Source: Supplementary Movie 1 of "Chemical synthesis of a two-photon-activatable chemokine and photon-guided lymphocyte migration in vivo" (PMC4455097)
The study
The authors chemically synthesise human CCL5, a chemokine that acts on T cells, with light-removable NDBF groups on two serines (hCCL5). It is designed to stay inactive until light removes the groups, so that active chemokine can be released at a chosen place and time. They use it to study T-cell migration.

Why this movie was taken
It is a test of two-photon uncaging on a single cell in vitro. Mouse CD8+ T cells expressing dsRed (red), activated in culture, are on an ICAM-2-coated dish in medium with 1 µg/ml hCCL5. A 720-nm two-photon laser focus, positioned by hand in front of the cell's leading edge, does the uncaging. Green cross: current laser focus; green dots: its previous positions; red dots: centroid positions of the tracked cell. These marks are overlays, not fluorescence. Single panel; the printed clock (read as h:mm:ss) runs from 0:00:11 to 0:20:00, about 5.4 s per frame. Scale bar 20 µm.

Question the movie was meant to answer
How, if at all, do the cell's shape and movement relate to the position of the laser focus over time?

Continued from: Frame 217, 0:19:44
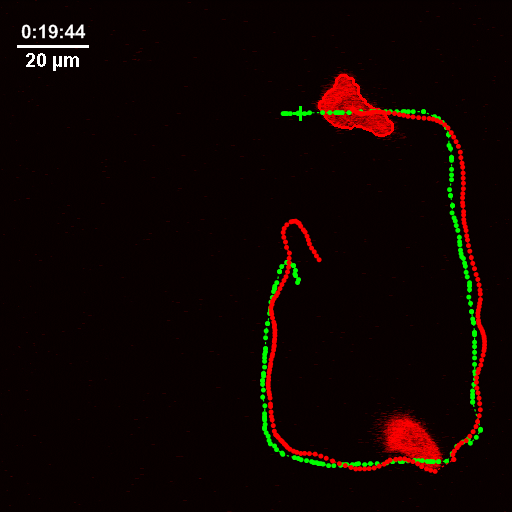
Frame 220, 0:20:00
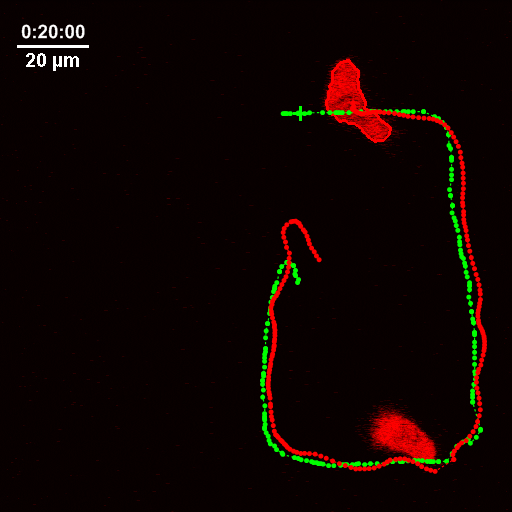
The T cell converts its sideways lobe into the dominant front and turns away from the uncaging focus as the movie ends. In 16 s the lobe extends about 4 µm (roughly 16 µm/min), first as a point and then as a blunt tip. Meanwhile the old front facing the focus withdraws about 2 µm, leaving the motionless focus roughly 7 µm away. The uropod hardly advances, so the cell bends and stretches from 21 to about 25 µm. Rac-driven actin has probably moved wholly into the lobe, with myosin II contraction drawing in the losing front.

Bringing the focus closer has not recaptured the cell, but earlier responses took from about 30 s to over a minute, so failure cannot be concluded. Weak CCL5 release, desensitisation or spontaneous turning could explain the escape.

Overall, three near-right-angle turns, each after the focus moved or jumped, support delayed steering, though the start of the second went unrecorded. Speed rises modestly, from about 11 µm/min before 7:07 to about 15 on most later runs; the operator's focus quickens in parallel, so this need not be chemokinesis. The light source biases the front without dictating it, and laser-only controls without hCCL5 would be needed to attribute this to CCL5.

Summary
An activated T cell crawls on ICAM-2, probably by pairing Rac-driven actin protrusion at the front with myosin II-driven retraction at the rear. Light-freed CCL5, probably sensed through CCR5, should bias where the front forms. The cell is compact at 0:11 but already moving away from the focus; by 0:53 it is polarised, and by 1:57 it has reversed and approaches the light. It follows nearly straight until 5:20. It then makes three near-right-angle turns after the focus shifts, at about 6:08-7:49, between 9:52 and 11:28, and 16:48-18:03. Delays run from tens of seconds to about a minute, but the start of the second turn falls in an unrecorded gap from 9:52 to 10:29. The front turns first; the rear follows the old axis and swings in last. Competing lobes appear at about 2:29, 9:31 and 12:32 (again by 13:09), then collapse. Speed averages about 11 µm/min until 7:07, then about 15 until 18:03 except for 10-11 at 12:37-14:24; the focus's own speed changes in parallel. From 19:07 the cell stalls behind a nearly stationary focus, and by 20:00 a sideways lobe has become its new front.

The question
The movie answers this partly: the cell's front and path follow the laser focus with a delay, but the cause is not isolated. The strongest evidence is the sequences 5:20-7:49 and 15:49-18:03, where the focus moves aside, the cell keeps straight, then its front turns. Across the run the cell's direction matches where the focus was heading about a minute earlier better than where it heads later, so the operator mostly led. The turn completed by 11:28 agrees but is weaker, because a neighbour was within about 1 µm and the focus jumped while no frames were recorded. The nearly superimposed tracks at 20:00 overstate the case, because the operator also adjusted to the cell. Early movement away (0:11-0:53), the detour at 9:31-9:52 and the final escape show bias, not full control. In another movie of the study, cells crowd onto an uncaging line over 54 min while the rest of the field does not fill, which supports attraction in a population. One cell, without laser-only or uncaged-CCL5 controls, cannot prove that a CCL5 gradient steers it.

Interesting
First, the cell reverses early by building a new front on its flank, but later turns by redirecting its existing front while keeping its uropod. Established polarity may restrict where CCL5 can act: in neutrophil-like cells, weakly polarised cells reverse on local receptor activation, whereas a strong myosin II-rich rear is refractory (PMC8595366). I am fairly sure of the shapes, less of the cause. Imaging Rac and myosin II reporters while placing the focus at front, flank or rear would test it.

Second, the cell leaves a nearly stationary focus after 19:07. It may respond best to rising CCL5, as neutrophil-like cells turn with the rate of change of PI3K signal rather than its level, through local feedback on Rac (PMC10553818); its receptors may also desensitise, and spontaneous turning is equally possible. Another cell in the study likewise reaches toward the focus, then crawls away from it once it is held nearly still. Confidence is low. Repeated static and moving sources, with a desensitisation-resistant receptor and laser-only controls, would separate these.

Third, another cell crosses the old track by 18:51 without following it, so freed CCL5 may leave no lasting guidance on this surface; immobilisation on glycosaminoglycans is needed for chemokine activity in vivo (PMC4443743). Confidence is low, since this cell's responsiveness is unknown and its blurred edge suggests it is partly out of focus. Adding responsive cells at set delays, with and without CCL5-binding glycosaminoglycans on the dish, would test this.

